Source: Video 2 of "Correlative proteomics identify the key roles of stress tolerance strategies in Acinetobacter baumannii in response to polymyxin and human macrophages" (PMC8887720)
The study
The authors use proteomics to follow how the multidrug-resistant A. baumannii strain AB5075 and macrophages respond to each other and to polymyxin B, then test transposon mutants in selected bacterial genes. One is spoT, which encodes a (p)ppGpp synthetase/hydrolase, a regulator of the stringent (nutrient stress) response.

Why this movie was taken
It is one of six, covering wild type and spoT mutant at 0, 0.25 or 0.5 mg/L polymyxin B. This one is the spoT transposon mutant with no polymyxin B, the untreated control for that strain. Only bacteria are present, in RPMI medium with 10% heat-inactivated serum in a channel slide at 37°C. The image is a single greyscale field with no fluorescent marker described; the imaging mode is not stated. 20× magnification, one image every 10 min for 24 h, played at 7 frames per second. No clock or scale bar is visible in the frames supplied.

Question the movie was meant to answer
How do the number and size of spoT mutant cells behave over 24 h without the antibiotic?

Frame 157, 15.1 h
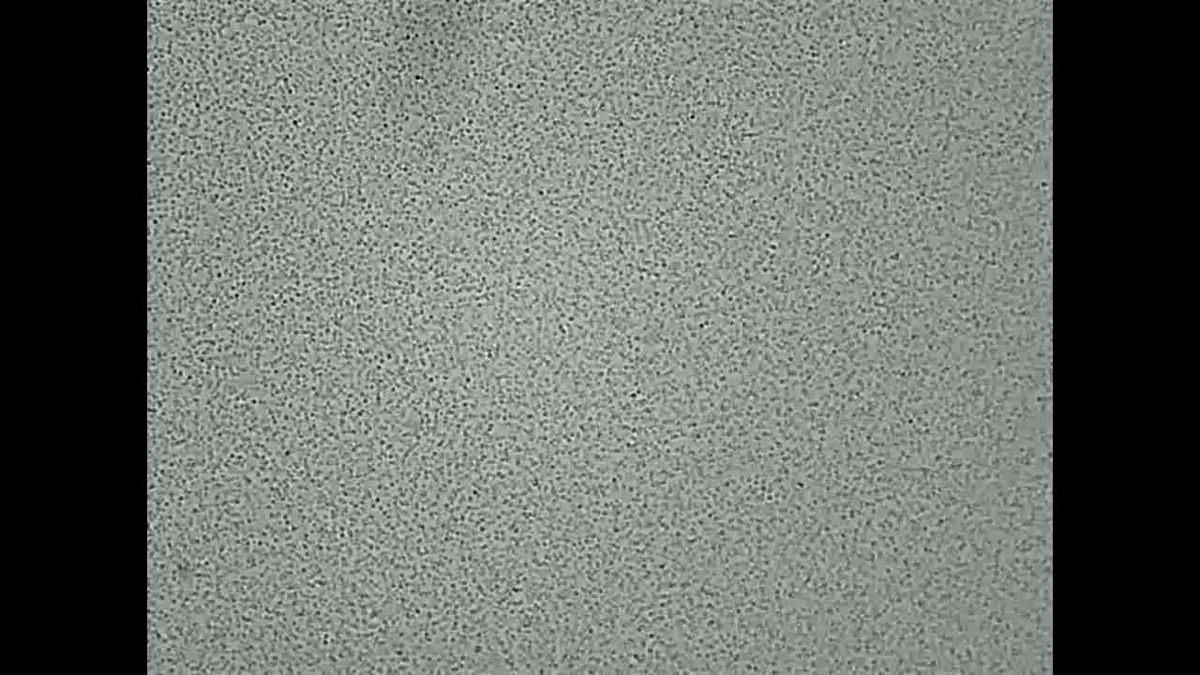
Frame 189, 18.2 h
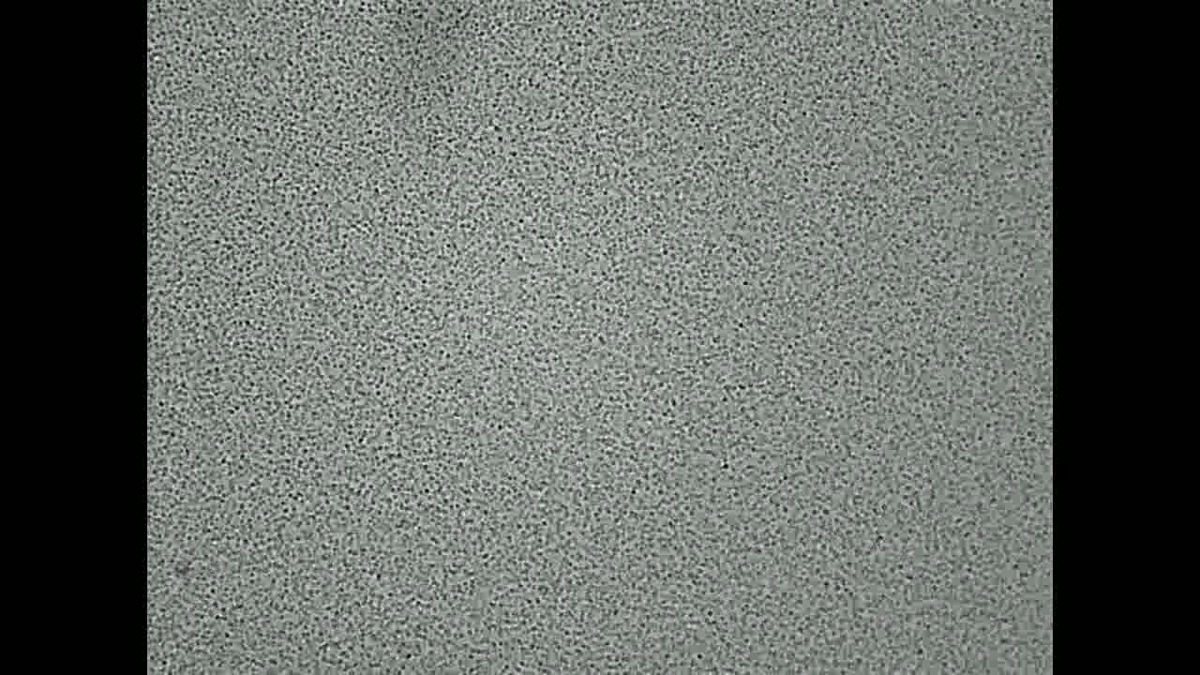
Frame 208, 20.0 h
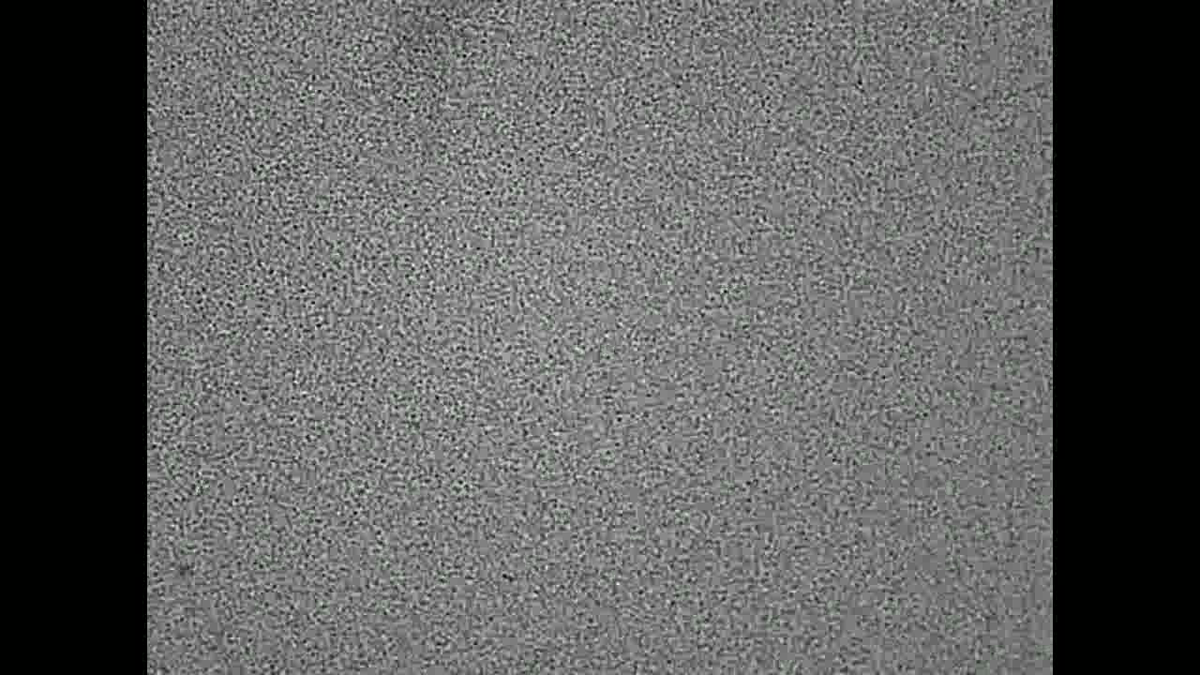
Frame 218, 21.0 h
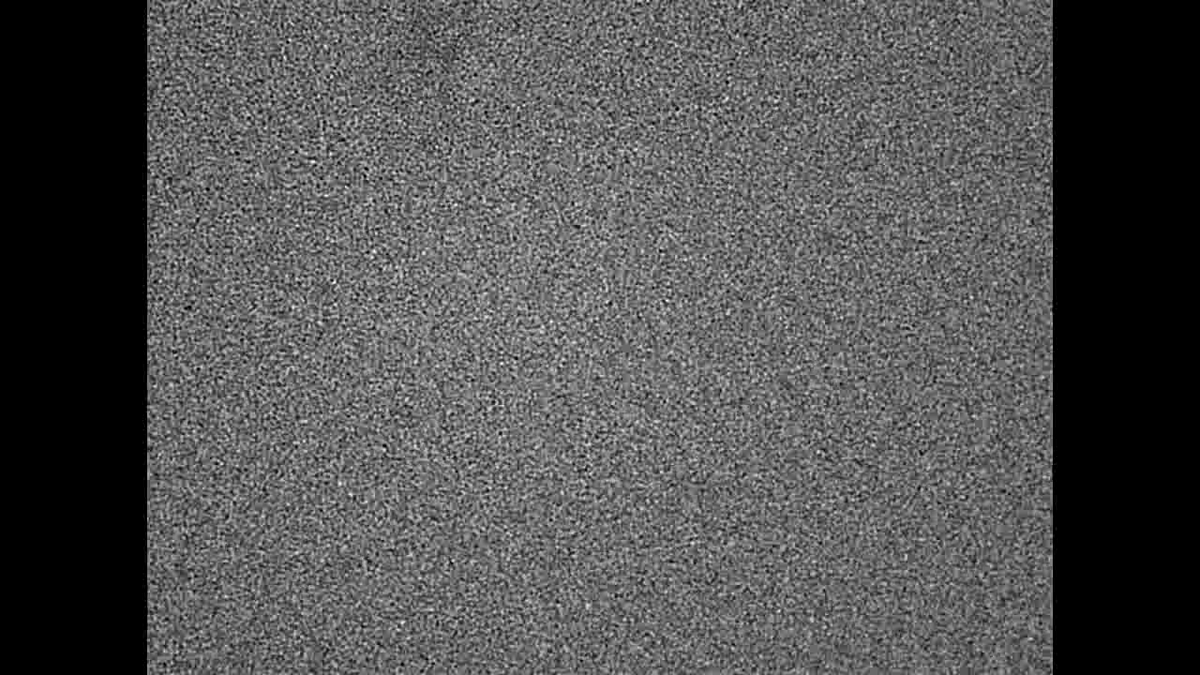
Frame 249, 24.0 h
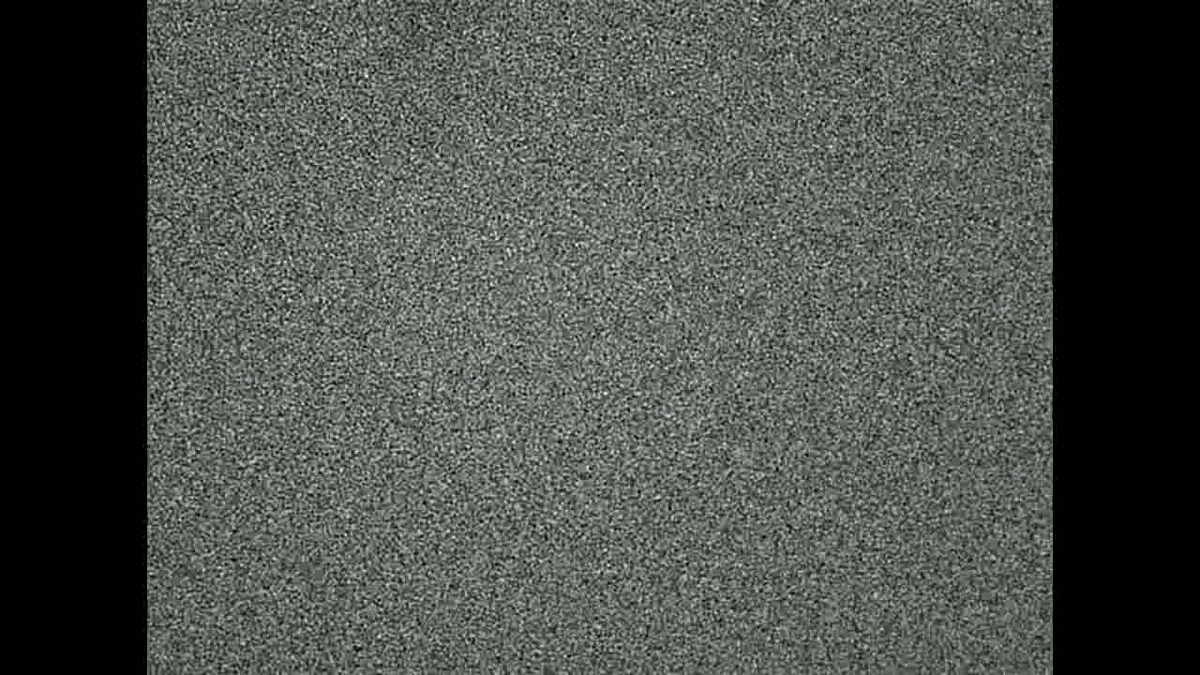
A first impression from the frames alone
Fairly abrupt late loss of transmitted light with a change to speckle-like texture, after about 15 h of slow change. Frames: between about 19.8 and 21.5 h transmitted light falls by roughly a quarter (per the notes). Separable dark ovals give way to a fine, high-contrast grain, and the new state then holds to 24 h. The notes report no such dimming in the untreated wild-type movie. Inference: a late burst of division or a cell layer or pellicle forming elsewhere in the optical path could do this, as could aggregation or settling, released polymer, or a change in refractive index on entry into deep stationary phase. Excess (p)ppGpp from impaired SpoT could alter stationary-phase behaviour, but nothing here reports it. A lamp, exposure or focus change remains a serious alternative.

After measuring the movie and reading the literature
Mutant bacterial culture darkens late, within two hours
In one movie of an untreated A. baumannii spoT mutant, the image lost about a fifth of its brightness in two hours after about 19.5 hours and its cells dissolved into a grainy texture, most simply because the chamber became crowded in depth, though the cause was not tested.

The cause could not be tested: there is no z-stack, no OD or CFU at 19-22 h, no blank channel, and one field of one untreated spoT culture. None of the other five movies shows the same late step.

What is seen is solid. The culture crowds slowly, begins to darken gently at about 15-16 h, then loses brightness steeply from about 19.5 to 21.7 h (132 to 104 grey levels, 22%) and levels off. Dark separable cells on a lighter background give way to a symmetrical grain: skew goes from -0.46 to +0.09 across five early and six late frames. Power moves out of the cell-size band into both coarser and finer structure.

A lamp change alone does not explain it, because scaling an image leaves texture unchanged. Nor does any monotone display change: matching early frames to late histograms leaves spatial structure as it was. Blur plus a display change does copy the coarse structure, which counts against my reading, but it removes fine detail that in fact increases. Real phase-contrast defocus was not simulated and remains possible.

The simplest explanation, by inference, is growth into depth: cells out of the focal plane scatter light and overlap into grain. The authors' counts for this condition climb from about 9,500 at 15 h to about 12,900 at 22 h. Both wild-type cultures regrowing under polymyxin B darken too.

Three things temper this. None of the three growing wild-type movies reaches positive skew or the late coarse-to-fine ratio, although absolute coarse contrast in the two regrown ones is similar. The count rise is gradual while the texture switch is fast. Untreated mutant and wild type have similar CFU at 24 h in a separate assay. A uniform layer forming out of focus could also fit; a fixed sheet in view is unlikely, because the coarse pattern is uncorrelated between images.

Absence from untreated wild type is weak evidence for a spoT effect: those movies are saturated, show apparent codec brightness cycles, and wild type crowded the field within hours.

The paper plots the count rise but does not mention the darkening. The nearest opened optical work ties image texture to culture density. Opened passages on (p)ppGpp in this species describe no such event. I score it as a probably ordinary sign of late dense growth, with one practical caution: after about 20 h single cells are poorly resolved in this compressed movie, so in-plane counts and areas there deserve care.

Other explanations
1. A layer, pellicle or aggregate elsewhere in the light path, or settling. About 0.18. For: fast onset, and a texture more extreme than in any WT movie. Against: late/before brightness ratio is smooth (about 0.75-0.80) with no clumps; the coarse pattern is uncorrelated between images (0.01-0.02), so no fixed in-view sheet. A uniform out-of-focus layer is not excluded.
2. True optical defocus or phase-ring drift, with or without a display change. About 0.17. For: blur plus histogram matching reproduces the coarse contrast and coarse/fine ratio; field shading deepens late (slope 1.17) as it does in ordinary flicker of this movie (1.08-1.14). Against: blur removes the fine detail that actually increases. Real phase-contrast defocus is not a Gaussian blur and could not be simulated, so it stays open.
3. Lamp or exposure change alone. About 0.03. Excluded as sole cause by texture, not as a contributor: flicker is not shared between spoT movies (lag-0 correlation -0.08 to 0.19), so they are no proven lamp control.
4. Stationary-phase refractive change, lysis or polymer, perhaps spoT-linked. About 0.07. Untested.

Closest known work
Nearest overall: PMC8887720 (source, opened). Same movie; Fig 5 plots the late count rise. Left as new: the brightness fall and texture switch at about 19.5-21.7 h.
Nearest optical result: PMC6962325 (opened at passages). Laser speckle in growing Bacillus thuringiensis: grain size and spatial contrast fall as density rises. Same: image texture tracks culture density. Different: laser light, other species, no mutant, and contrast falls there whereas it rises here.
PMC12742793 (opened at passages): AB5075 (p)ppGpp mutants; cells lacking (p)ppGpp partly filament in stationary phase; SpoT described as a hydrolase. No such darkening in the passages read.
PMC8366539 (opened at passages): ppGpp-deficient ATCC 17978 makes less biofilm; opposite perturbation; no time-lapse in the passages read.
Abstract or search entry only: PMC9974481 (SpoT hydrolase-only) and PMC4216135 (pellicles).

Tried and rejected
Whole-frame measurements that included black side bars were redone; a check smudge and vignette values are rejected for the same reason. WT means are approximate: brightness drifts and resets about every 12 frames (apparently codec) and 1-7% of pixels saturate. Dust-shadow fading is inconclusive: main 0.0896 ± 0.0028 to 0.0766 ± 0.0043, but the non-growing spoT 0.25 movie also fell, 0.0880 to 0.0784. Flicker correlation did not establish a shared imaging session for the spoT movies. Within ordinary flicker at frames 110-190, dimmer frames have higher coarse and fine contrast (r -0.62, -0.54) but skew barely follows (-0.18), so contrast alone is a weaker marker than skew. My first claim that regrown WT matches the late texture was narrowed: absolute coarse contrast matches; skew and coarse/fine ratio do not. A check was cut off; missing parts rerun in checks.

